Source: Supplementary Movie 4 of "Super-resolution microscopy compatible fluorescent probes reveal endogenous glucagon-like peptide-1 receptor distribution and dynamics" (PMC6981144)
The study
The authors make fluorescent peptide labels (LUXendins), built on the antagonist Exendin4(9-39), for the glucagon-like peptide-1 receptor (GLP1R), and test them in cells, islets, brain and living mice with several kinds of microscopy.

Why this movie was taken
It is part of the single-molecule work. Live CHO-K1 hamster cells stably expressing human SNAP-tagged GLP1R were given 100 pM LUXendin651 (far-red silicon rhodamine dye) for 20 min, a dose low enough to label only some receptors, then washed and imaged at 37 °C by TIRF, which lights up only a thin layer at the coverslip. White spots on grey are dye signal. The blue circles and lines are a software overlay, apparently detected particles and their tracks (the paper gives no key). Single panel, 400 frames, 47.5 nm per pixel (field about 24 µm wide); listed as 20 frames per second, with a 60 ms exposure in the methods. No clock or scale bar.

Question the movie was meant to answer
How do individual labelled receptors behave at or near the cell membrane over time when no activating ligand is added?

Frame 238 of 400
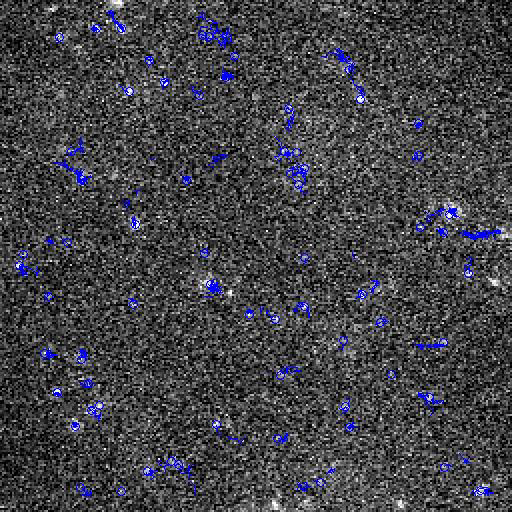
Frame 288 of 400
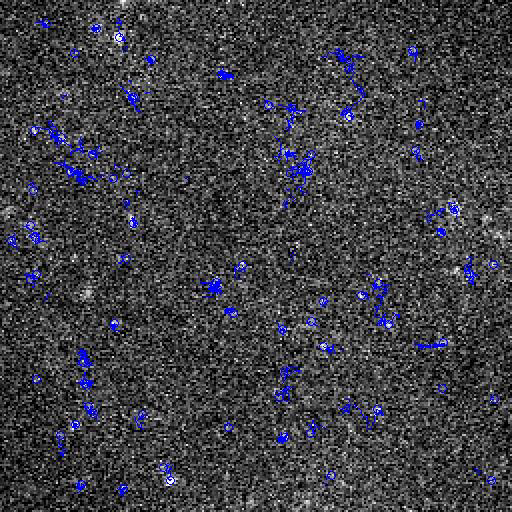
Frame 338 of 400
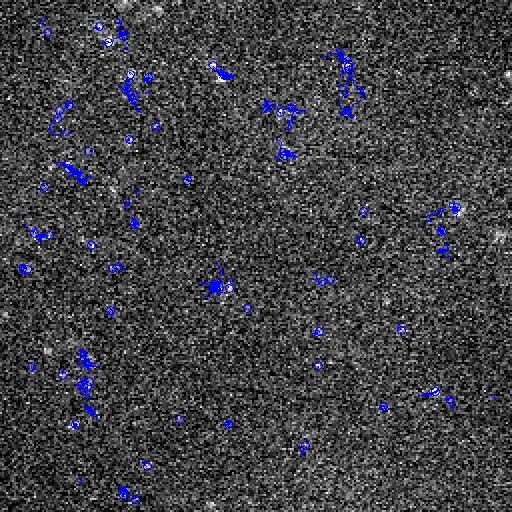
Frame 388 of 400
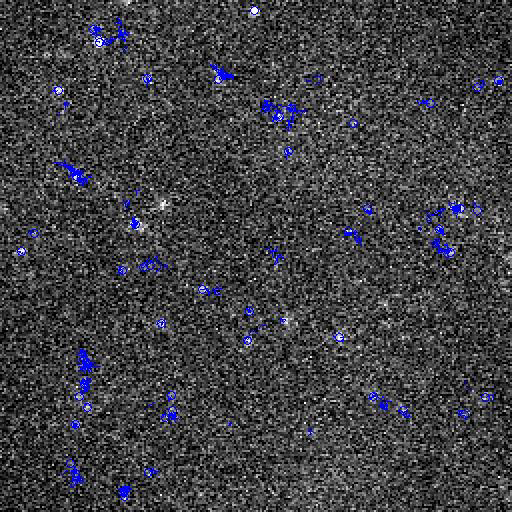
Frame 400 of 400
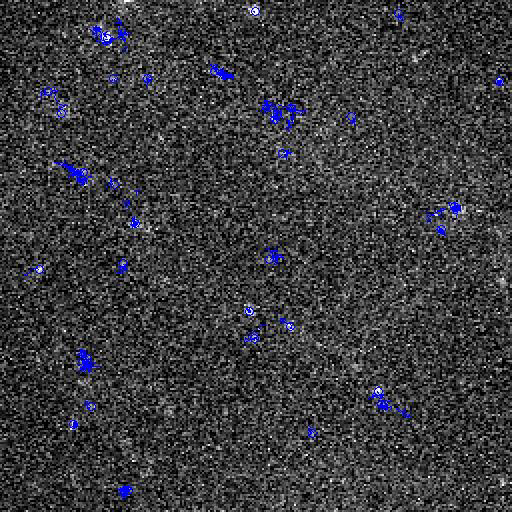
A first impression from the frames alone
One receptor is confined, escapes, is held elsewhere, returns, and is then pinned more tightly at a third place. Seen: one bright spot leaves its patch at about 214-217, is held within about 0.4 µm during 246-296, returns to the original patch by 338, and from 366 sits within about 0.05 µm until it vanishes in one step after 387. The tracks stay in a band about 2-3 µm long. Inference: one receptor meeting traps of different tightness argues for traps in the membrane rather than permanently mobile and immobile receptor classes, and the return suggests a larger compartment around the small traps (hierarchical confinement). It is a single case.

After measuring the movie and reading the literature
One roaming receptor stops twice, then vanishes
In one recording, one labelled GLP1 receptor out of 60 long tracks wanders over about 3 micrometres and twice stops within about 50 nanometres at two different spots, while its looser 'patches' and its return to an earlier area are no more than random wandering would give.

The larger claim fails its tests: nested compartments and a meaningful return are not supported, and the cause of the stops cannot be tested in this one-colour recording. What remains is one molecule, 1 of 60 long tracks in one cell, that was mobile and stopped in turn.

The check was clean because Supplementary Movie 3 is the same recording without the blue overlay. The spot was detected in 260 of 263 frames from 125 to 387, with a rival candidate in one frame; a separate linker joined frames 106-387. The described path is right: it leaves its patch at about 214, dwells low in 246-296, is back by about 338, stops at 366 and vanishes in one step after 387. Identity is weakest in dim frames 326-337, but the spot stays visible and a coincident newcomer is about a 1% event.

The reader missed an equally tight first stop at 154-176 (33 nm against 44 nm), so 'pinned more tightly at last' is wrong. A two-state fit beats one state by 122 BIC units, and 0 of 5000 one-speed walks stopped so tightly. The first stop is followed by release.

The looser features are ordinary. The 246-296 dwell is matched or beaten by 19-57% of simulated walks and the elongation by 11-14%; the return occurs in about 5% for a patch chosen afterwards. Measured without choosing a patch, revisiting gives P=0.21. Corrals of 0.12-0.16 µm would have been seen; ones near 0.2 µm only sometimes.

The stops themselves are ambiguous. Both are brighter than every equally long mobile stretch (942 and 1150 against at most 911), which fits a spot nearer the glass, perhaps stuck to it, as well as a membrane trap. Other tracks did not brighten consistently. No other lasting track stopped at either site. A strict rule flagged a second track, but it is an immobile spot with dim outliers. That rule finds 83% of simulated stops, so the scarcity is probably real for stops of about 21 frames.

Fig. 6a prints this trajectory to about frame 305, but the paper sorts whole tracks and, in the passages read, does not discuss switching. The same receptor has been tracked and classed by whole track before, and EGFR is known to alternate between free and immobile within seconds. This is a single GLP1R example of a known behaviour.

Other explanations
1. Hierarchical confinement (small traps in a 2-3 µm compartment). For: 1.3 x 3.2 µm track, one return. Against: dwell, elongation and patch-free revisit (P=0.21) are in the Brownian range. About 0.07; not excluded, since corrals near 0.2 µm or wider are only partly detectable.
2. Sticking of the exposed label or receptor to the coverslip. For: both stops brighter than all equal mobile windows; basal membrane faces glass. Against: no consistent brightening in other loosely switching tracks, itself a weak set. About 0.3 as the cause of the stops; needs a glass or height control that does not exist here.
3. Identity swap. For: dimming to about half (481 against about 810) in 326-337 during the return. Against: spot detected in each of those frames with no competitor; new tracks of 10 or more frames start within 5 px at 0.0009 per frame, about 1% over the stretch. About 0.03. The first stop and release would still stand.
4. Two co-moving molecules: last stop is about 1.4 times brighter, but loss is in one step. About 0.05.
5. One-speed Brownian motion: rejected for the stops only (0/5000).
6. Drift, focus change or overlay error: rejected.

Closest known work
Nearest: PMC6716783 (opened, passages): SNAP-GLP-1R in CHO-K1, TIRF and u-track; vehicle 14% immobile, 32% confined, 48% normal; exendin-4 raises immobile to 77%. Same receptor, cells and classes; classes whole tracks. What is left as new is only one GLP1R molecule seen in both states in turn.
PMC4648588 (opened, passages): EGFR switches reversibly between free, confined and immobile states within seconds (immobile about 1 s), with clathrin-coated pits, not requiring ligand. Same kind of behaviour and dwell; other receptor class.
PMC3979375 (opened, passages): A2A receptor fitted by a two-state hidden Markov model; a GPCR, but quantum dots in neurons.
PMC11615292 (opened, passages): class B PTH1R, two diffusing populations (67% fast, 0.14 µm²/s), clathrin clusters; also reports peptide label stuck to coverslip glass as a class to be excluded, which bears on rival 2.
Abstract only: PMC2768823, PMC6226389, PMC8394669, PMC9320997, PMC2952625 (transient trapping or state-switching within single tracks, other proteins or methods).

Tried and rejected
Overlay artefact, drift or focus jump, one-speed Brownian cause of the stops: rejected. Loose confinement at 246-296, revisiting (chosen patch and patch-free) and elongation: not above chance. Shared stop sites: no sustained second visitor, only short tracks at 52-59 and 91-109 near the first site. Loose switching rule: too permissive. Second strict hit, 128-377: an immobile spot, withdrawn. Track 261-400: slow D 0.03, not a true stop. Three-state fit: scored worse (BIC -1076 against -1098). Not possible here: clathrin, actin or glass controls, independent cells.

